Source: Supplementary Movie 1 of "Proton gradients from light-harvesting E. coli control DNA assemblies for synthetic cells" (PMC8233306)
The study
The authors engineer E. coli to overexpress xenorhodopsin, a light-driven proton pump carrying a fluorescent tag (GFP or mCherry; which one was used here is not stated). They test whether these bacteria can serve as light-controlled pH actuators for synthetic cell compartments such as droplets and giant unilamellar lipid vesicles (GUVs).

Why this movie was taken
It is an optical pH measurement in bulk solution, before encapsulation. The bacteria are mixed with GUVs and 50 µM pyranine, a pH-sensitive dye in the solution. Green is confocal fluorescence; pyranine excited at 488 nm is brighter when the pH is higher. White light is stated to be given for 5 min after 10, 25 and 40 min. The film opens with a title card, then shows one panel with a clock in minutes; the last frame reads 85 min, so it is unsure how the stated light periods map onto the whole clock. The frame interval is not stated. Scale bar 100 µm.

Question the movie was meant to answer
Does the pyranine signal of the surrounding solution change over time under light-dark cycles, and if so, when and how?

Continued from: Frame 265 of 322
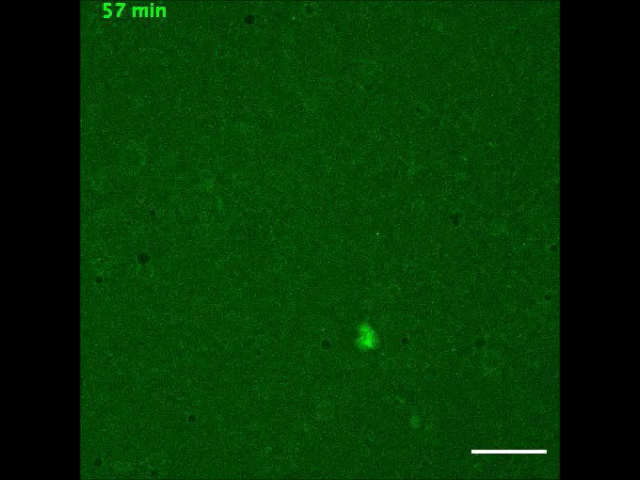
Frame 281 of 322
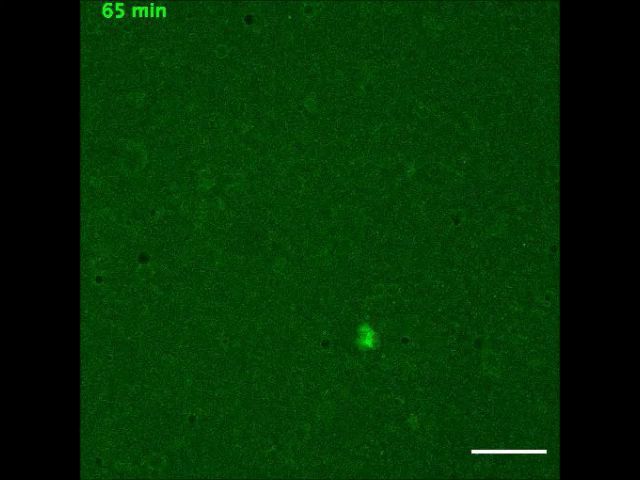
The medium settles toward its dark level after the third cycle: pyranine dims slowly and evenly, by about 9% from 57 to 65 min, in steps too small to separate between neighbouring frames. A slow tail also followed the second fall. Proton efflux weakening as the gradient left by pumping runs down would fit, with acidic metabolic products still entering a buffered solution.

The absence of a rise is the more informative result. The earlier rises came at about 20, 35 and 50 min, so a free-running 15 min cycle should have brightened the dye by 65 min. It did not, which fits three light periods and weakens any rhythm of the cells or a periodic instrument drift as the driver. A focus change triggered by the lamp remains possible.

The larger vesicles still exclude the dye and the faint rings hold steady. The clump dims by about 7%, close to the medium's share, whereas at the sharp falls it lost a clearly smaller share. Slow drift in excitation or detection, or bleaching, could therefore make up much of this tail, which alone does not prove re-acidification.

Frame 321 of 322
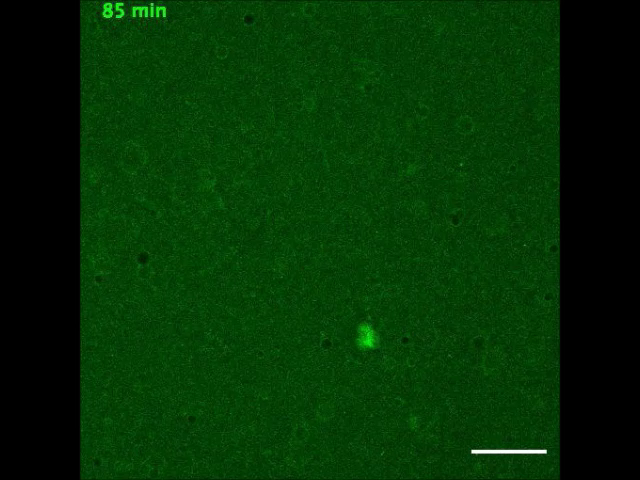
The suspension rests near its dark proton balance: from 65 to 85 min pyranine only wanders, sinking by about 5% until 73 min and returning to the starting level by the end. The clump follows by the same share both ways, as a slow drift in excitation or detection would make it, so this need not be a pH change. Proton leak, respiratory export, acid production and buffering probably now offset one another. No fourth rise comes near 65 or 80 min, where a 15 min rhythm would have placed one. That strengthens the reading of three external light periods driving the three rises, with the clock running about 10 min ahead of the stated schedule.

The final level equals or slightly exceeds the one at zero, so bleaching is slight and the sharp earlier falls probably reflect re-acidification. The faint rings stay strong throughout, as in every dim state, while they faded in each bright one. A focal shift therefore accompanied each light change, but it was mostly complete in the first bright image or two while pyranine went on climbing, so it cannot explain the whole rise.

Overall, the movie supports repeated, reversible alkalinisation of the medium, most simply by xenorhodopsin. Proving the pump's role still needs illuminated cells without it.

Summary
E. coli carrying xenorhodopsin share one buffered solution with lipid vesicles and pyranine. In other work, E. coli expressing a xenorhodopsin raise the pH of their medium in light, and a protonophore abolishes this [PMC5118547], so the medium should become more alkaline and pyranine brighter. In darkness, leak, respiratory export and acid release should return protons.

The medium stayed near a dim baseline from 0 to 19 min, wandering by about 5%. Pyranine then brightened across the field between 19 and 20, 34 and 35, and 49 and 50 min. Each rise went on for two to four more minutes in shrinking steps, to 43–48% above the preceding dim level, and each bright state lasted about 5 min. Signal fell between 24 and 25, 39 and 40, and 54 and 55 min, losing about half of the gain in the first minute and the rest more slowly; no fourth rise came by 85 min. The simplest reading is three rounds of net proton uptake followed by return. Larger vesicles stayed dark inside, so the changing signal came mainly from dye outside them. The rises come about 10 min later on the clock than the stated light periods, so a clock offset is likely but not shown.

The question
Largely answered for when and how the signal changes, partly for why. Pyranine in the medium clearly changes in three reversible cycles, seen in the rises at frames 189–191, by 221, and 249–251, and the falls at 199–201, by 231, and 259–261. Frames 199 and 257 show bright states, 231 an early return and 321 the final dim state. The 15 min spacing and 5 min duration match the stated light periods, and the cycles stop after three, which supports light as the trigger. In the companion droplet movie, the larger droplets brighten by roughly 15% at 15, 30, 45 and 60 min and are back near their starting level 5 min later, the same spacing on a clock that there fits the stated schedule.

A general excitation or detection change is unlikely, because the clump changes by a smaller share than the medium in each cycle, whereas both change by nearly equal shares during slow dim-state drift. A focal shift does accompany each bright state: rings fade and the same small vesicles appear. It is mostly complete in the first bright image or two while pyranine keeps climbing, so it may add to the early steps but does not explain the whole rise. Illumination is not marked, a single excitation gives no absolute pH, and no pump-free control is shown.

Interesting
1. The medium changes quickly at each switch, then more slowly over a few minutes. Fast proton movement driven by the membrane potential may precede slower exchange with buffers and metabolism. High confidence in the pattern, low in the cause; the late tails of the second and third falls may be mostly instrument drift, since the clump shares them. Test with ratiometric pyranine, faster imaging, a protonophore such as CCCP, and varied buffer strength.

2. Some vesicles exclude pyranine throughout, while faint rings with a slightly brighter rim show only in dim states (frame 321) and return at the same places each time. The rings could be leaky vesicles, labelled or dye-binding membranes, seen best in the dim-state focal plane. High confidence that the larger dark vesicles exclude dye and that the pattern repeats, low for what the rings are. Test with a lipid dye, z-stacks and a pH-insensitive tracer.

3. The bright clump gains and loses about as much signal as the medium in each cycle, but a smaller share of its own, and it is mostly not saturated. It may be aggregated, GFP-tagged cells with a steady signal, seen together with dye in the solution around them. Moderate confidence. Test with a DNA stain and with spectra separating GFP from pyranine.

